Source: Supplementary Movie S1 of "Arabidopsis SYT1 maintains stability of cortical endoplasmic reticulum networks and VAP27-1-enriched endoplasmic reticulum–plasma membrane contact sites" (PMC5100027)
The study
The authors use live confocal imaging, antibody labelling and a mutant to ask where the Arabidopsis protein synaptotagmin 1 (SYT1) sits in the cell, and how it relates to another protein, VAP27-1, to the cortical endoplasmic reticulum (ER) and to the plasma membrane.

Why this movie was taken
It is part of the first, descriptive step on SYT1. Leaf epidermal cells of Nicotiana benthamiana (tobacco) transiently co-express SYT1-GFP, driven by the native SYT1 promoter, and RFP-HDEL, a marker of the ER lumen. No drug or mutant is mentioned. It is a single merged panel. The colour key is not printed; green is presumably SYT1-GFP and red RFP-HDEL, with yellow or orange where both signals overlap. Printed clock: 0 to 220 s. The frame interval is not stated. Scale bar 2 µm.

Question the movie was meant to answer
How is the SYT1 signal distributed relative to the ER marker, and how do the two signals behave over time?

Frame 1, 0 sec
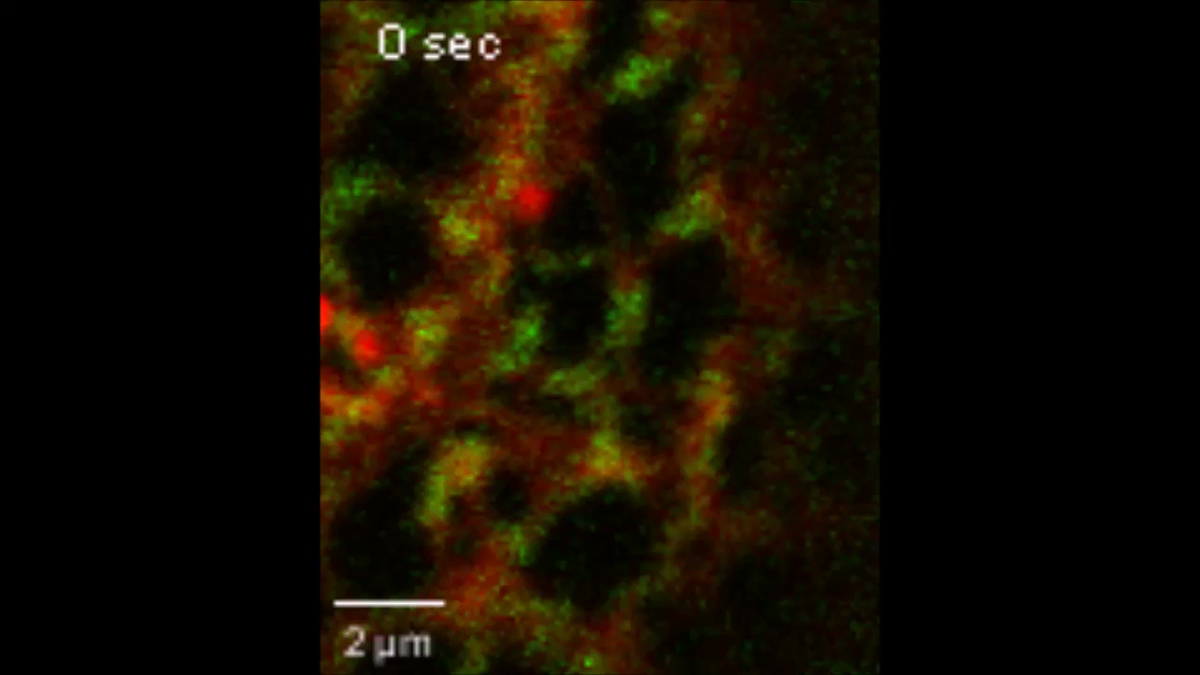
The cortical ER of this leaf epidermal cell forms a thin network of tubules and small sheets, pressed between the plasma membrane and the vacuole. In plant cells, actin and myosin continually remodel this network, while some points stay tethered to the plasma membrane. From other work, SYT1 is anchored in the ER membrane by its N-terminal end, and its C2 domains can bind plasma membrane lipids, so it is a candidate tether. RFP-HDEL, retained in the lumen, reports where the ER is; SYT1-GFP reports where the protein gathers on it. The movie asks whether SYT1 covers the whole ER or only part of it, and whether those parts move with the network.

At the start, the ER encloses open meshes about 1-2 µm across. SYT1 is unevenly spread along it, in short patches at mesh edges and some junctions, while neighbouring stretches carry mostly RFP-HDEL. Some patches overlap the lumen marker; others have little of it, perhaps because the ER there is narrow or flattened and holds little lumen. A few compact RFP-HDEL bodies lack evident SYT1; their identity is unclear, possibly lumenal protein accumulations. One frame cannot show whether the patches are anchored, and light-microscope resolution cannot show membrane contact.

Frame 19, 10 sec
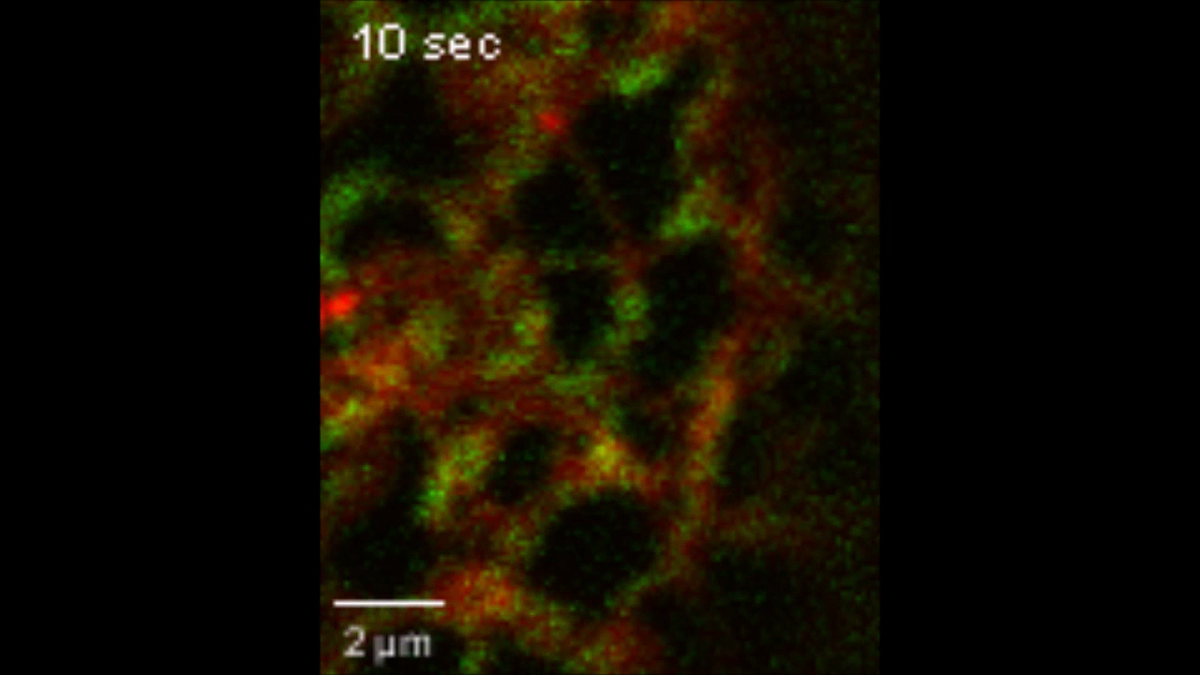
Over these 10 seconds the ER lumen rearranges around SYT1 patches that mostly stay where they were. RFP-HDEL now fills the lower part of a round mesh that was open, so an ER sheet or dense tubules have probably spread into it, while a neighbouring mesh has widened as the strand beside it drew back. Probably myosin pulling along actin drives this, though ER moving into the focal plane could also fill a mesh.

The SYT1 patches along several mesh edges and junctions keep nearly the same positions and spacing. One beside a central mesh now overlaps RFP-HDEL more, as if the lumen expanded or moved in beneath a persistent SYT1 domain. This favours SYT1 being held at relatively fixed sites, perhaps by plasma membrane binding, but two time points cannot prove anchoring.

The compact RFP-HDEL bodies have changed position. If the upper one is the same body, it travelled about 1.5 µm, which suggests mobile cargo or organelles rather than fixed ER domains.

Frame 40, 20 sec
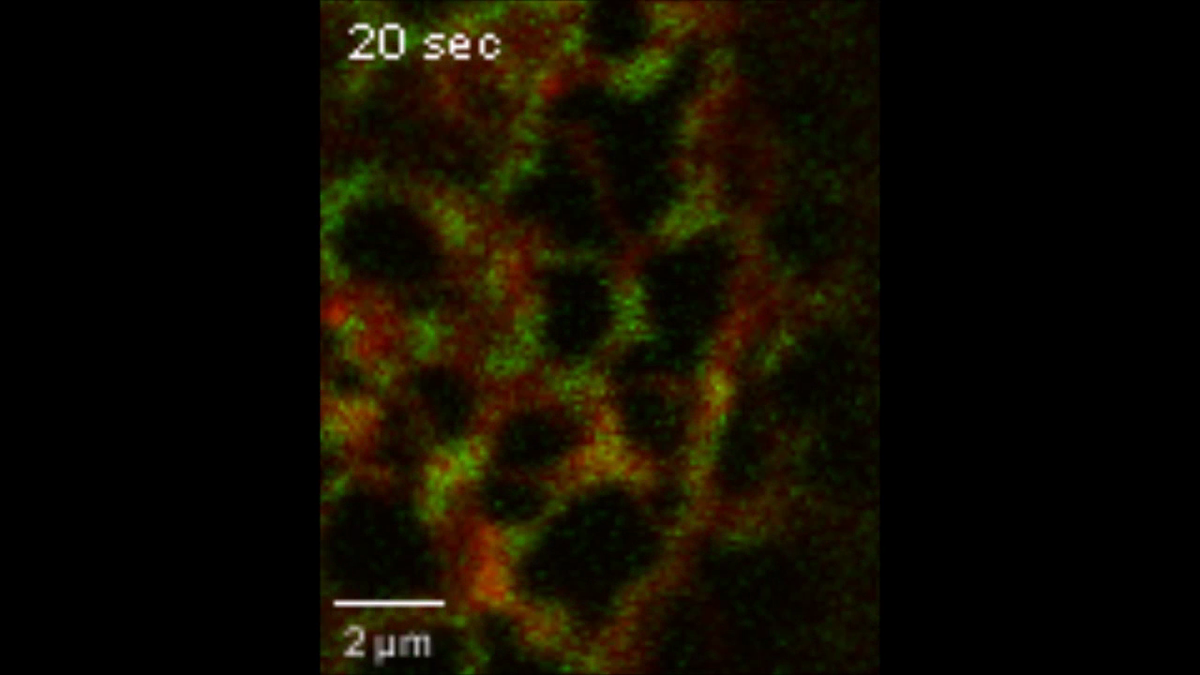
Over these 10 seconds, the dense ER on the left of the field opens into a looser network. RFP-HDEL clears from part of it, a new mesh about 1 µm wide appears, and the round mesh that had partly filled is open again. This probably reflects sheet-to-tubule conversion as actomyosin pulls ER away, though a sheet leaving the focal plane would look similar. Lower down, a thin strand now separates two small openings, so the network is also gaining or shifting tubules.

The SYT1 patches hardly follow these changes. Those bordering the central and upper meshes keep their places, and one within the opening sheet stays put while the surrounding RFP-HDEL thins, leaving it richer in SYT1 than in lumen marker. A third time point thus strengthens the case for SYT1 domains held in place, probably on ER membrane with little lumen, while the ER between them remodels. What holds them is not shown.

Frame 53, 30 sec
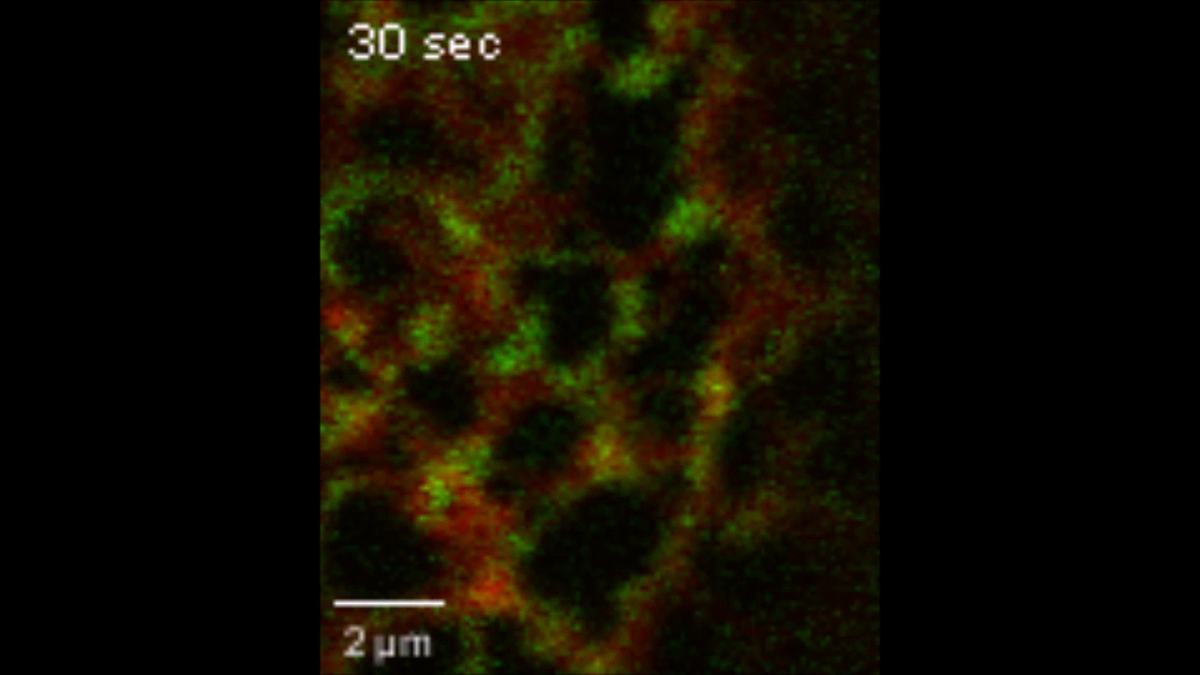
The ER lumen keeps remodelling while the SYT1 domains largely hold their positions. The RFP-HDEL strand that crossed the large upper mesh is gone or has shifted sideways, and ER now fills the mesh's lower left corner. The round mesh on the left has partly refilled, and a broad sheet has spread beside the lower-left SYT1 patch, closing much of a small opening. Meanwhile the central mesh widens as lumen marker withdraws from its left side, probably again through actomyosin pulling, although some ER could be changing focus.

At that widening edge the SYT1 patch stays behind and stands out more clearly from the lumen marker, as does the patch at the junction below the upper mesh. Persistence is not rigidity, though: the lower-left patch changes outline and mixes more with RFP-HDEL, so its SYT1 may redistribute locally.

The upper RFP-HDEL body has disappeared, but those at the left edge and lower left barely move, so my earlier description of these bodies as mobile does not fit all of them.

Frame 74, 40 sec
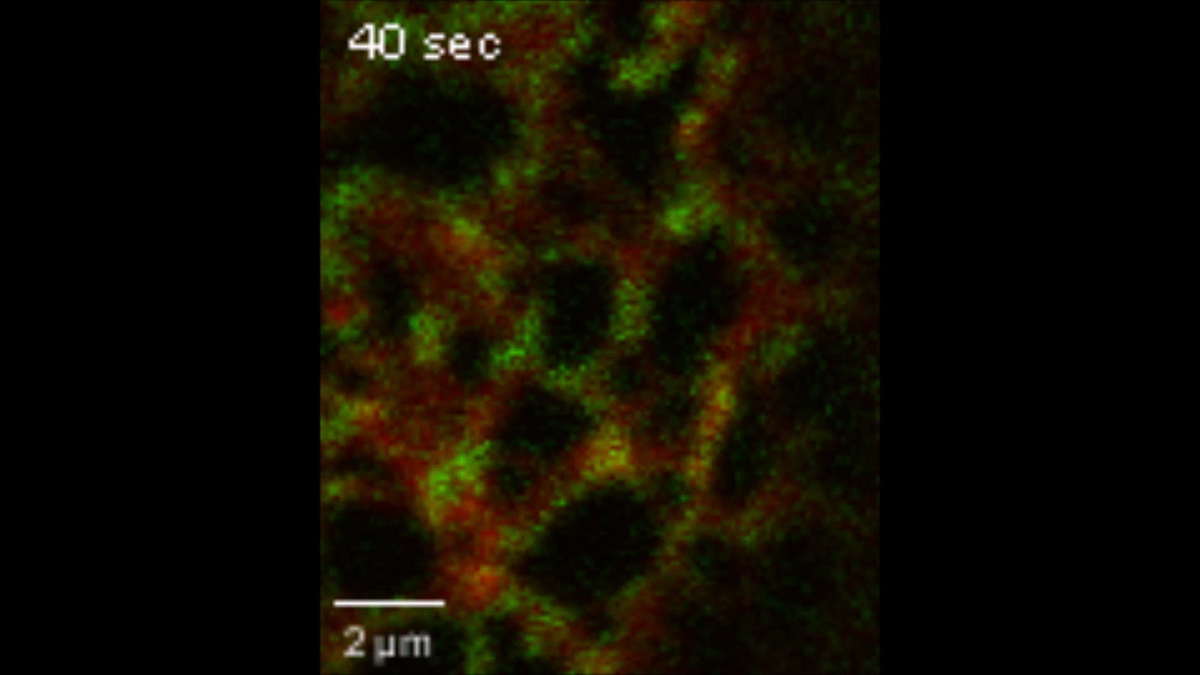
The ER lumen rearranges again on the scale of the earlier intervals, yet most SYT1 domains stay where they were. At the upper left, RFP-HDEL withdraws and a small gap opens into a mesh more than 3 µm wide. Just below, ER fills most of the round mesh and the opening beneath the neighbouring SYT1 patch, while a new small gap separates that patch from the central one. Membrane and lumen are probably being redistributed between neighbouring sheets by actomyosin, although 10-second sampling hides the route and a focus shift could contribute.

SYT1 patches on both sides of the central mesh and at the junction below the upper mesh hold position through this, which fits local retention. They still reshape: the two flanking the new gap narrow, and one along the former round mesh now overlaps more RFP-HDEL. The lower-left patch brightens slightly over lumen marker that has hardly thinned, so it looks richer in SYT1 but still overlaps the lumen.

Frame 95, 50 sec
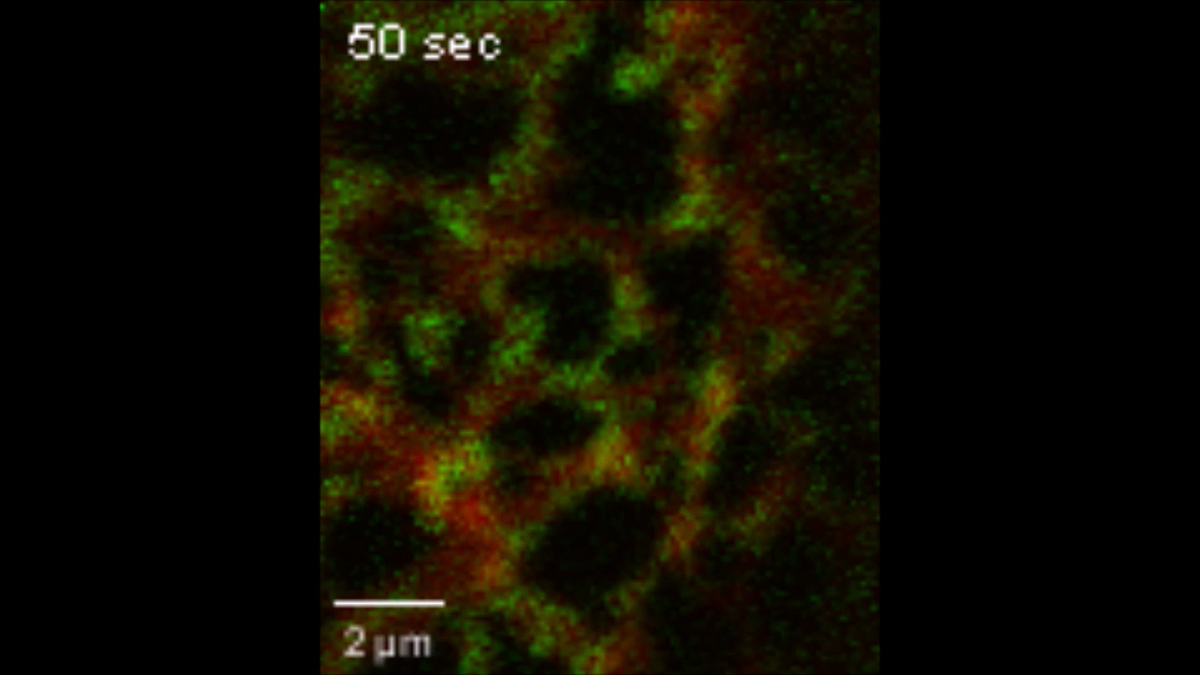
The ER lumen now withdraws from around a SYT1 domain that stays behind. Left of the central mesh, RFP-HDEL retreats from part of the area it filled 10 seconds ago, and the small gap there extends beneath the SYT1 patch. The patch is not cut off: lumen marker is still clear within it and continues into the neighbouring ER, so SYT1 sits on an ER strand or small sheet left between openings, as a protein anchored in the ER membrane should. The patch also broadens, so retention at a site still allows SYT1 or its membrane to spread locally.

The same clearing, probably driven by actomyosin, enlarges the upper mesh and the upper left of the central mesh, while an ER strand pushes down the roof of the mesh below. SYT1 stays at the junction beneath the upper mesh and on both sides of the central one. Its overlap with lumen changes in both directions: the patch at the upper left loses RFP-HDEL, while those right of the central mesh and at the lower left gain it. Overlap therefore seems to follow the mobile lumen more than movement of SYT1.

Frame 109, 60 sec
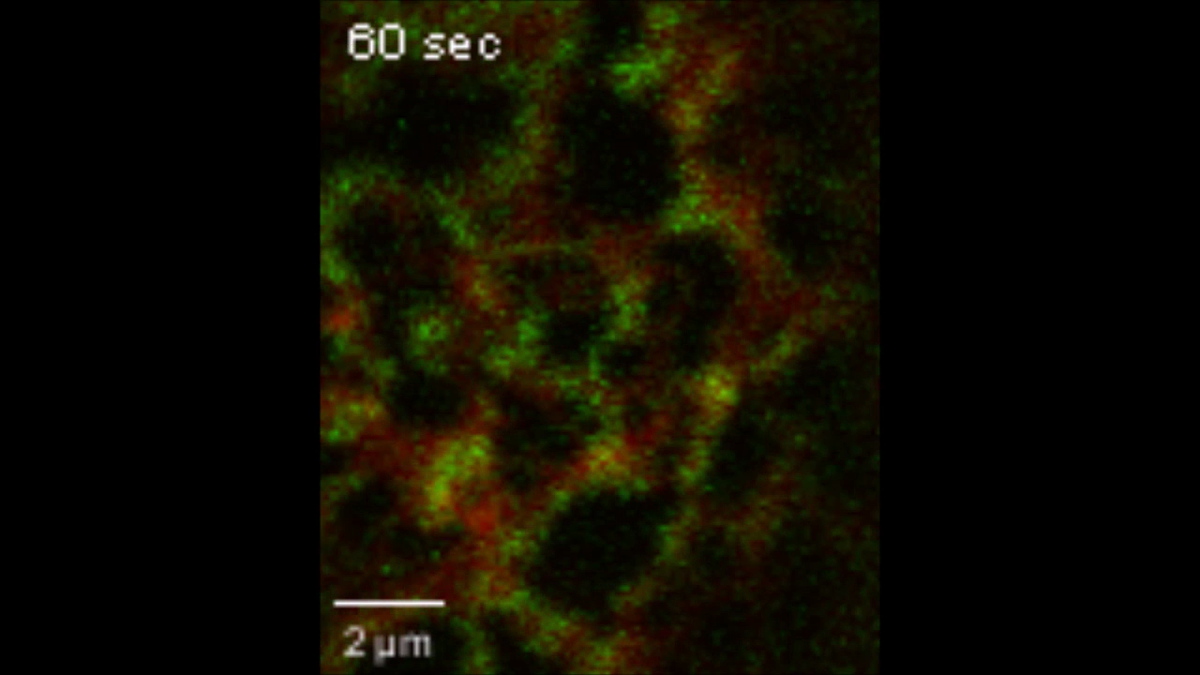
A thin ER tubule that has roofed the central mesh since the start stands out again as the broader ER above it thins, and it carries both SYT1 and RFP-HDEL. SYT1 is therefore not confined to its patches: some lies along tubules, and the patches are probably local enrichments. The strand keeps nearly the same place through the changes above it, so thin tubules can persist as well as patches. Faint lumen marker enters the mesh's upper half, through new tubules or ER coming into focus.

The SYT1 patch left of the central mesh keeps its site but contracts to a compact spot with a weaker surround, so its broadening was temporary. Dim RFP-HDEL refills the gap on its right, widening the patch's contact with the network. The spot's tiny dark centre is too small to interpret.

The flanking central patches and the upper junction also persist, although the left one is more ragged. The lower-left patch elongates, again showing reshaping within a retained domain.

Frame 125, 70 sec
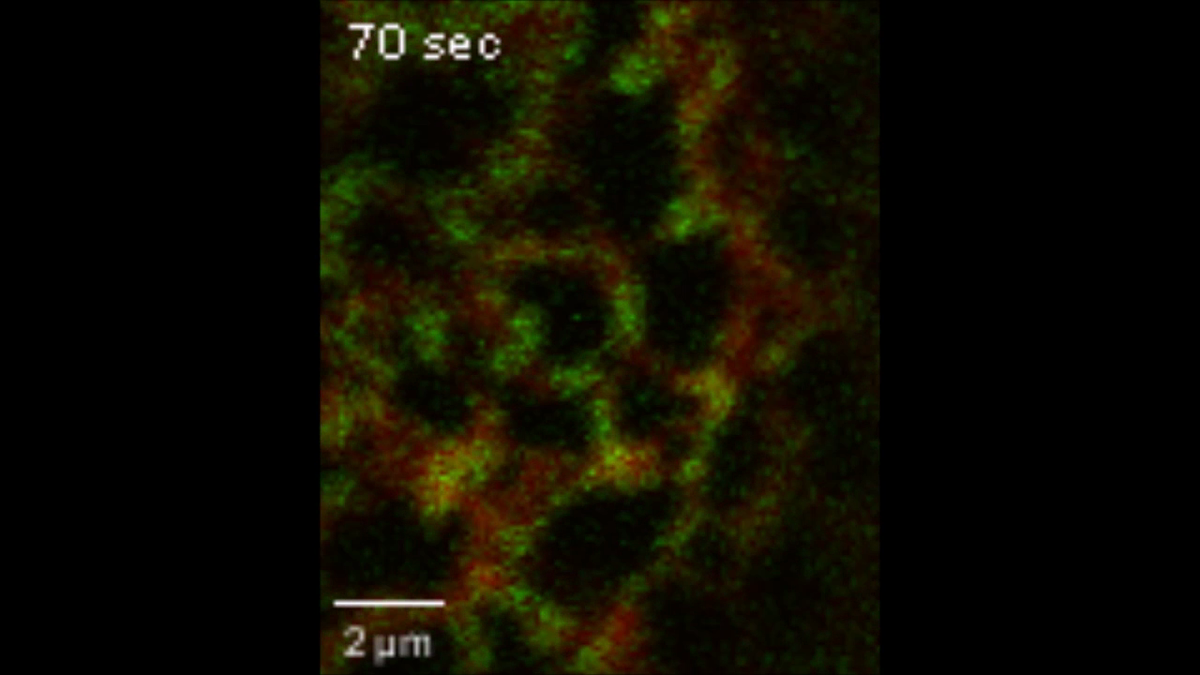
The ER around the central mesh resolves into a cleaner ring while the SYT1 domains on it stay in place. Faint lumen marker leaves the mesh's upper half, so the ER glimpsed there was short-lived or briefly in focus. The thin tubule across the roof becomes a broader strand rich in RFP-HDEL, probably by widening or merging with neighbouring ER. Below, the lumen moves the other way: a sheet fills the lower half of the next mesh, leaving a narrow opening above it.

SYT1 still flanks the central mesh, and on its floor a short patch and a strand running down to the junction become more distinct, perhaps as local enrichments along tubules. The left SYT1 spot elongates and loses its dark centre while RFP-HDEL spreads beside it, so SYT1 keeps its site as the ER around it fills in.

The RFP-HDEL bodies at the left edge and lower left, which I called nearly stationary, are no longer distinct at those sites; they may have moved, dispersed or left focus.

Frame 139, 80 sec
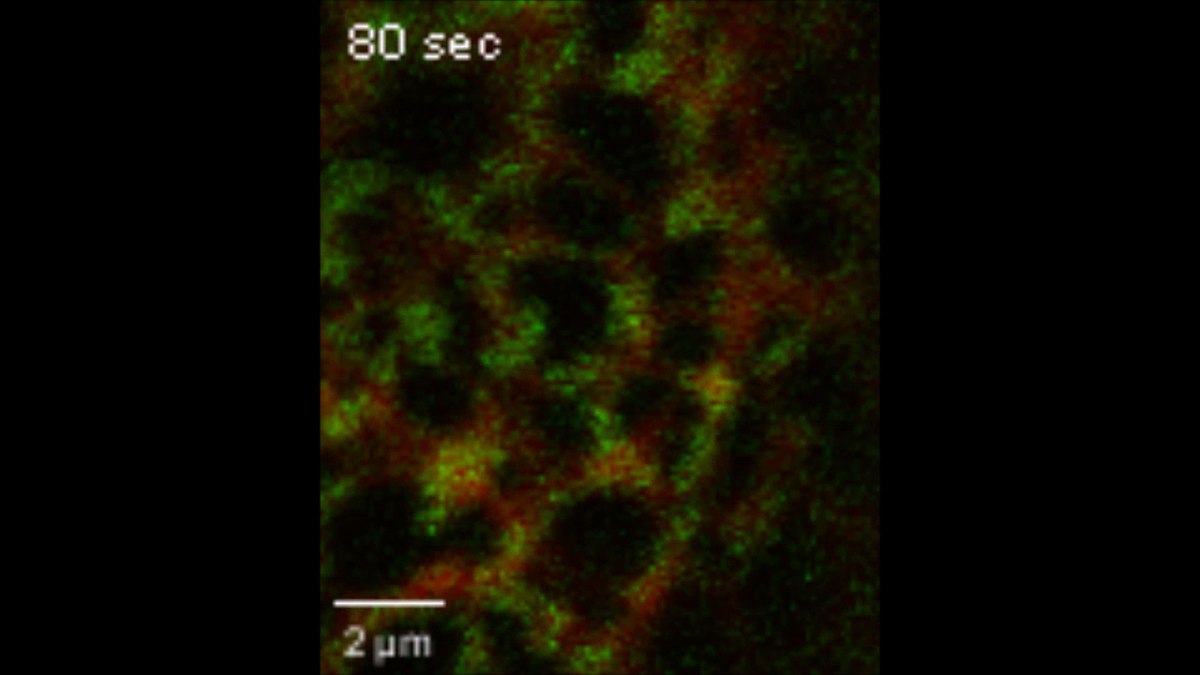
The ER network subdivides over these 10 seconds: new strands cross two open meshes while the main SYT1 domains hold their sites. A faint strand carrying mostly RFP-HDEL cuts diagonally across the upper mesh, closing off a rounder opening above the central mesh, and another bridge splits the mesh to the right of the central one. Growing tubules that fuse with the opposite side, or sliding junctions, could produce this; strands entering focus are also possible.

Lower down, the sheet between the lower-left patch and the large bottom mesh narrows to a strand carrying both markers. The lower-left SYT1 patch stays behind, with a SYT1-rich tail reaching into the cleared space, again suggesting retention on ER with little visible lumen.

Patches flanking the central mesh and at the upper junction persist, but the short patch on the mesh floor fades and spreads, so that enrichment was less stable. An elongated RFP-HDEL accumulation appears at the lower left; its origin is unresolved.

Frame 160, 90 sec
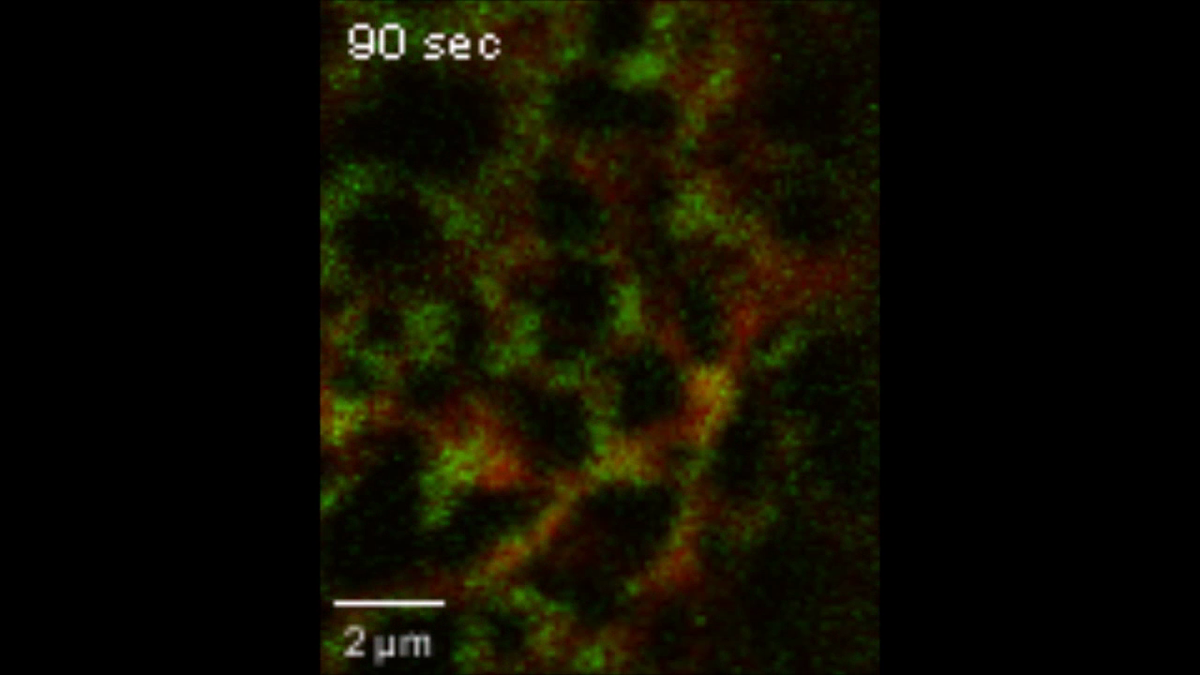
The ER pulls a strand taut between two sites: a straight tubule about 2-3 µm long, carrying both SYT1 and RFP-HDEL, now runs from the SYT1-rich junction below the central mesh toward the lower left, replacing a bent strand. Straightening suggests tension, probably from actomyosin pulling or a branch point sliding toward the junction, which itself hardly moves. Such a junction would be a natural place for plasma membrane tethering, though none is shown.

Next to this tubule, the lower-left domain unmixes: SYT1 keeps its site while RFP-HDEL gathers in a wedge on its right, so lumen is redistributed more readily than SYT1. The flanking central patches and the left spot also stay, and the right flank loses lumen marker.

Elsewhere the round left mesh reopens, ER thickens across the upper mesh, and the bridge right of the central mesh is replaced by strands converging on a brighter junction carrying both markers. The elongated RFP-HDEL accumulation is gone, so it was short-lived or moved away.

